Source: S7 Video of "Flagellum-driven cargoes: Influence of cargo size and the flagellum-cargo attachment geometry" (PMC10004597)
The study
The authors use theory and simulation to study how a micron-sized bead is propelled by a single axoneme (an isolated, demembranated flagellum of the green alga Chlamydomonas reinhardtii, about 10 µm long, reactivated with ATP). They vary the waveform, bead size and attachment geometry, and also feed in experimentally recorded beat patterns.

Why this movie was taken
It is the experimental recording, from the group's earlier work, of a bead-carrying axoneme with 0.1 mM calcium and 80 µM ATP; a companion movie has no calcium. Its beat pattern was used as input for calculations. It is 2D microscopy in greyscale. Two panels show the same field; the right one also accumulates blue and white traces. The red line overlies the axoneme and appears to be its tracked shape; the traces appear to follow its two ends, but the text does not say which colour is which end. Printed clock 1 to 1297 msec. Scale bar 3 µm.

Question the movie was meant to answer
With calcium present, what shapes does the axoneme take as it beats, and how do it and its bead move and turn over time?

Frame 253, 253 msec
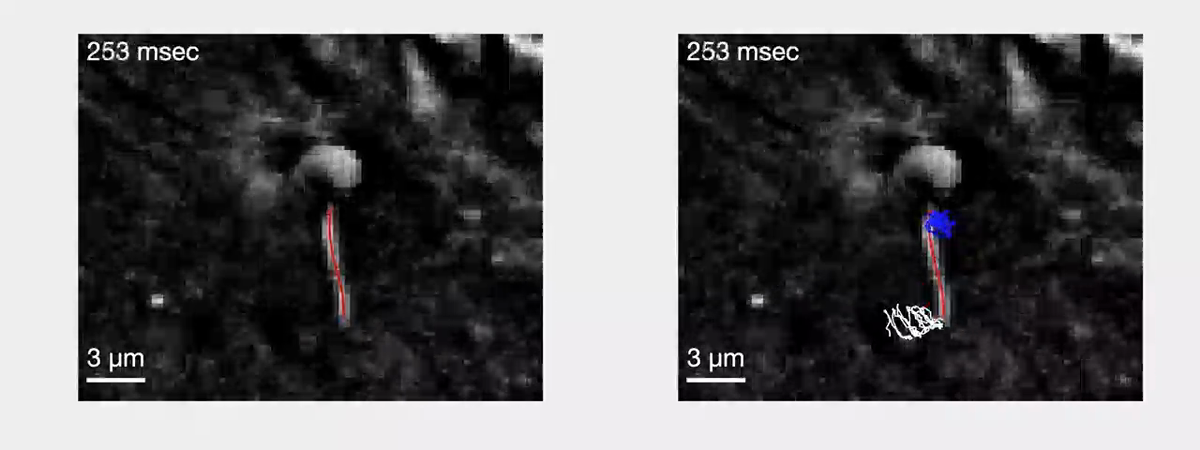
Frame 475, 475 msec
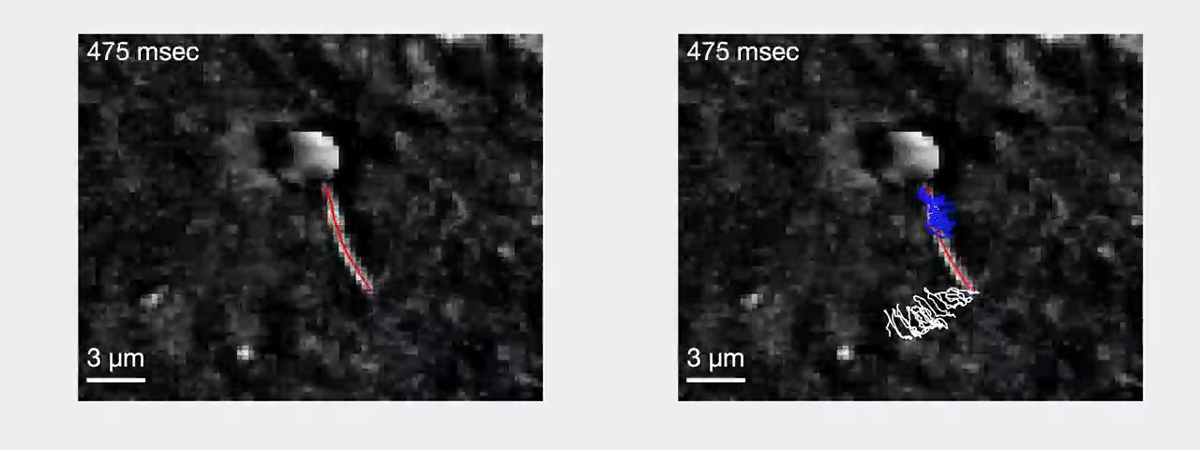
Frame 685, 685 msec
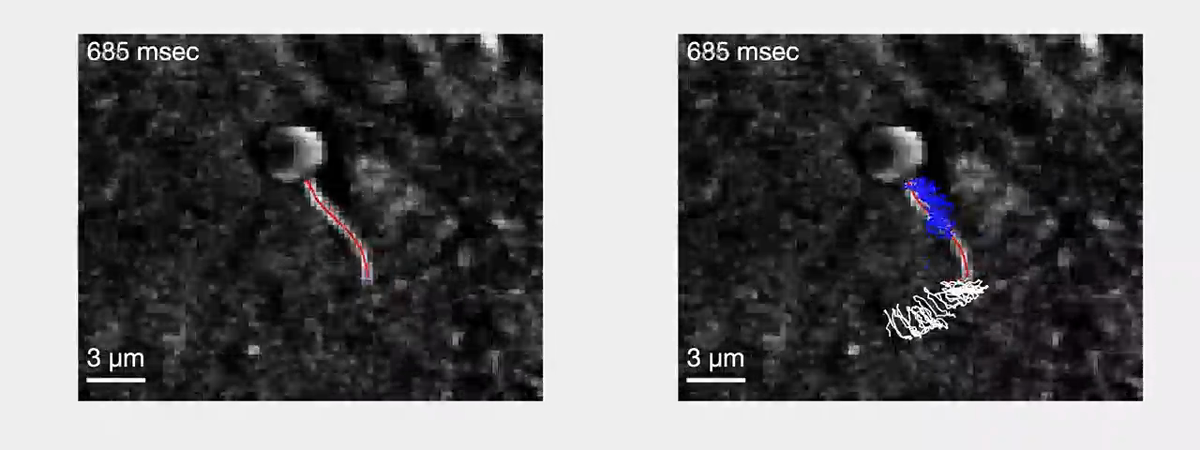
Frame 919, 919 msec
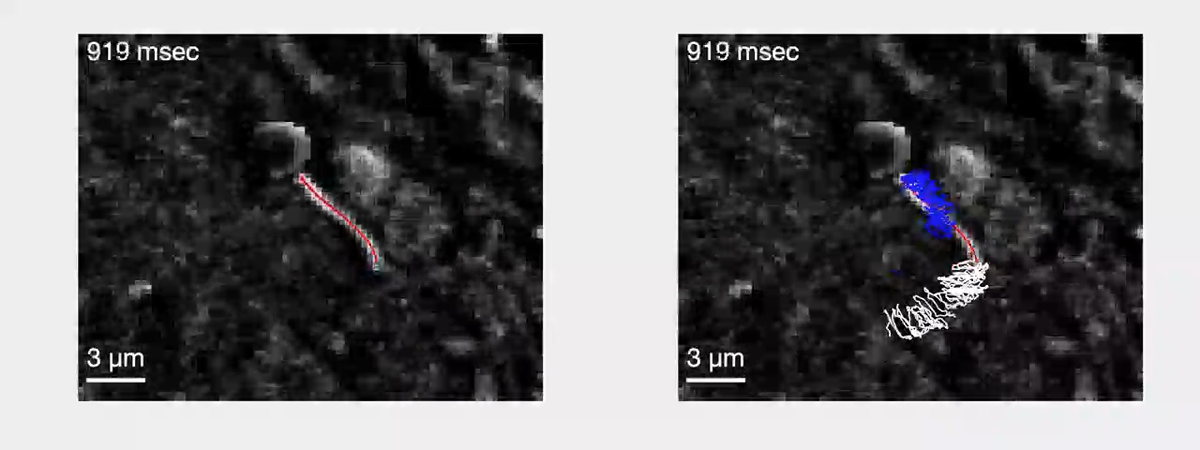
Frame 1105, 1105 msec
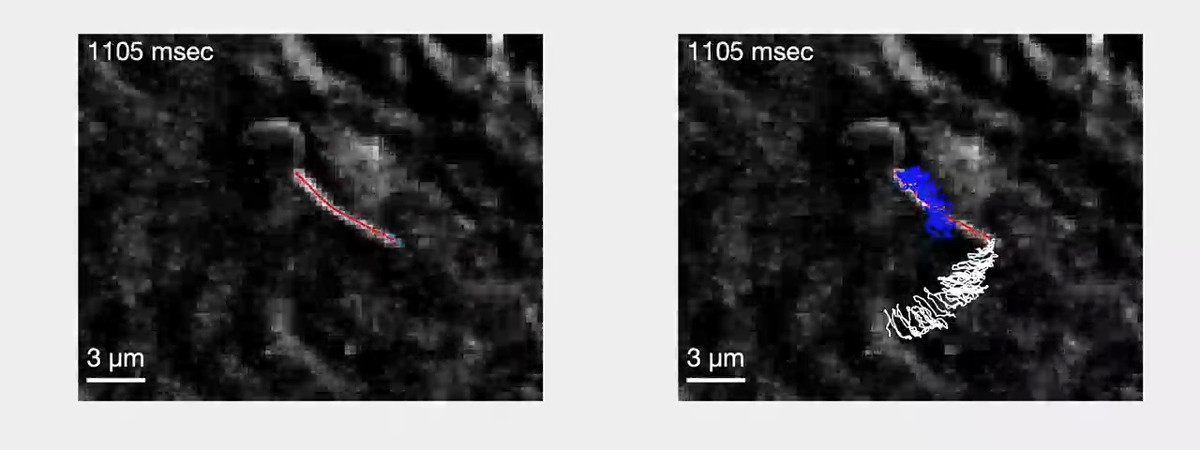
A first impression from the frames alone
Turning speeds up, pauses, resumes and fades, and does not follow bend depth. The deepest strong bends (about 120°, near 280 and 322 msec) coincide with the fastest turning. Yet bends of about 100° (634 msec) and 80–90° (the last beats) occur while turning is nearly stopped, and bends of only 55–70° (960–1105 msec) accompany steady turning of about 2° per beat. The tip loops show this as spaced, overlapping, then spaced again. Bend depth alone therefore does not set turning. A slow hidden variable is likely: axoneme roll, bead orientation at the joint, or surface contact.

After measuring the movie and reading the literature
Uneven turning of a bead-pulling flagellum
In one recording, a bead-carrying algal flagellum turned in fits and starts that the depth of its bends did not predict, but its pause and restart cannot be told apart from random beat-to-beat jostling, so no hidden steering factor is needed.

What would decide the cause cannot be measured here: roll, height and bead-joint angle are not readable in this 2D movie, and there is no second calcium recording. What follows concerns one axoneme and 29 beats.

I re-extracted the tracked shape in every image and averaged the heading over each beat. The uneven turning is in the record. It runs at about 3.5° per beat, dips near 244 msec, reaches 6-7° around the two deepest bends (125° and 131°), nearly stops from 480 to 700 msec, resumes at 2-2.5°, and fades to 0.6°. This does not depend on how beats are cut. Bend depth is a poor guide: without the two deepest beats the correlation is 0.13, and after 380 msec it is nil. Two details of the note are wrong. Turning was brisk before its stated start, and 960-1105 msec is irregular, not steady.

The step to a hidden slow variable is not established. Compared with a random walk having the record's own beat-to-beat scatter, the pause and restart are unremarkable (P = 0.135), although the overall decline is somewhat unexpected (P = 0.024). Thermal rotation alone would supply that scatter if the axoneme has the tracked length of 5.9 µm (2.1-2.6° expected, 2.1° observed), but not if it is the 10 µm the paper quotes for axonemes in general (P at most 0.004). The first reader did not consider random turning.

I also ran the suggested test, feeding each shape into resistive-force theory. It matched the wobble within each beat and put the fastest turning in the right block, but explained little of the beat-to-beat turning (r about 0.2-0.4) and missed the pause and restart. So the refuting outcome was not met; random turning would give the same failure.

The bead's changing look is no evidence of roll: the field fits time-average subtraction with slow drift.

In the calcium-free movie turning also slows for about ten beats, more than thermal motion allows, but there it follows bend depth (rho = 0.61, 30 beats). The claimed independence from depth therefore failed in the only other movie measured.

In what I read, the source reports only mean turning, about π/4, and Fig 9 has no time course. I measure 71°, so the gap to its model is nearer threefold than the 1.5-fold implied, though my model value shifts with smoothing and bead geometry. Slowly varying turning is known from human sperm. What is left as new is a description of one swimmer.

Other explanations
1) FULL BEAT SHAPE SETS TURNING (the note's refuter): about 25%. Resistive-force theory on every tracked shape reproduces the within-beat wobble (r = 0.73, gain 1.04, R/L = 0.1) but only partly the per-beat turning (r = 0.36; rho = 0.27, p = 0.16; other settings r = 0.21-0.42). For: it puts the fastest turning at 270-380 (1.6°) and weak turning at the end (0.4°). The second-harmonic phase term is the best shape predictor (rho = 0.38, p = 0.044, uncorrected, one of five tried), and in S6 turning follows depth. Against: it predicts 1.1° in the pause (measured 0.7), 0.4 at 380-480 (3.8 by the same method) and 0.1 at 950-1110 (2.2). Prediction noise of about 0.7° per beat limits the test.
2) HIDDEN SLOW VARIABLE (roll, joint, surface): about 20%. For: the model gives 25° of the measured 71°; turning declines over the movie; bead shading changes. Against: shading fits subtraction of a time average from a drifting field (early and late backgrounds correlate at -0.44; contrast 25 to 14 to 28), so it is not a roll gauge. The bead-centre fit was unreliable. The shortfall moves with smoothing (15-43°) and bead geometry (21-70°; a large sideways bead gives the full 70°), though no setting gave the block pattern.
3) TRACKING OR BEAT-WINDOW ARTEFACT: about 5%. Chord and tangent estimates and seven phase references agree; the rotation is visible in one-beat averages of the image.

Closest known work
NEAREST: PMC5680276 (opened, passages): tethered human sperm (35 cells) turn at a rate that varies smoothly in time and correlates with second-harmonic intensity, only weakly with mean curvature. Same: uneven turning not set by one simple bend measure. Differs: tethered sperm, explained by waveform. Left as new here: only a description of uneven turning in one calcium-treated, bead-carrying axoneme.
PMC4354980 (opened, passages): sparse rolling of mouse sperm abruptly changes path. Same: roll as a cause of changed turning. Differs: roll is seen from the head.
PMC8323821 (opened, passages): Chlamydomonas flagellar apparatus; mean turning depends linearly on static curvature and on squared wave amplitude. Differs: no bead, no pauses in the passages read.
PMC7616081 (opened, passages): Chlamydomonas beats are noisy with long memory in beat intervals. Differs: cells, not swimmer turning.
PMC10004597 (source, opened): mean turning only for this movie.

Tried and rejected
An early beat analysis overwrote the deepest bends as outliers, giving false shallow depths and a false negative correlation (rho = -0.47); discarded (replaced by). As predictors of turning: static curvature (rho = 0.02), wave amplitude (0.22), second-harmonic amplitude (0.27), beat duration (-0.13), none significant. Bead shading as a roll gauge: rejected. Bead-centre circle fit for joint angle: unreliable. Model variants (no bead, larger bead, gap, sideways attachment): none reproduced the block pattern. S6 before 190 msec: segmentation failed, dropped. The fluid model was not run on S6.

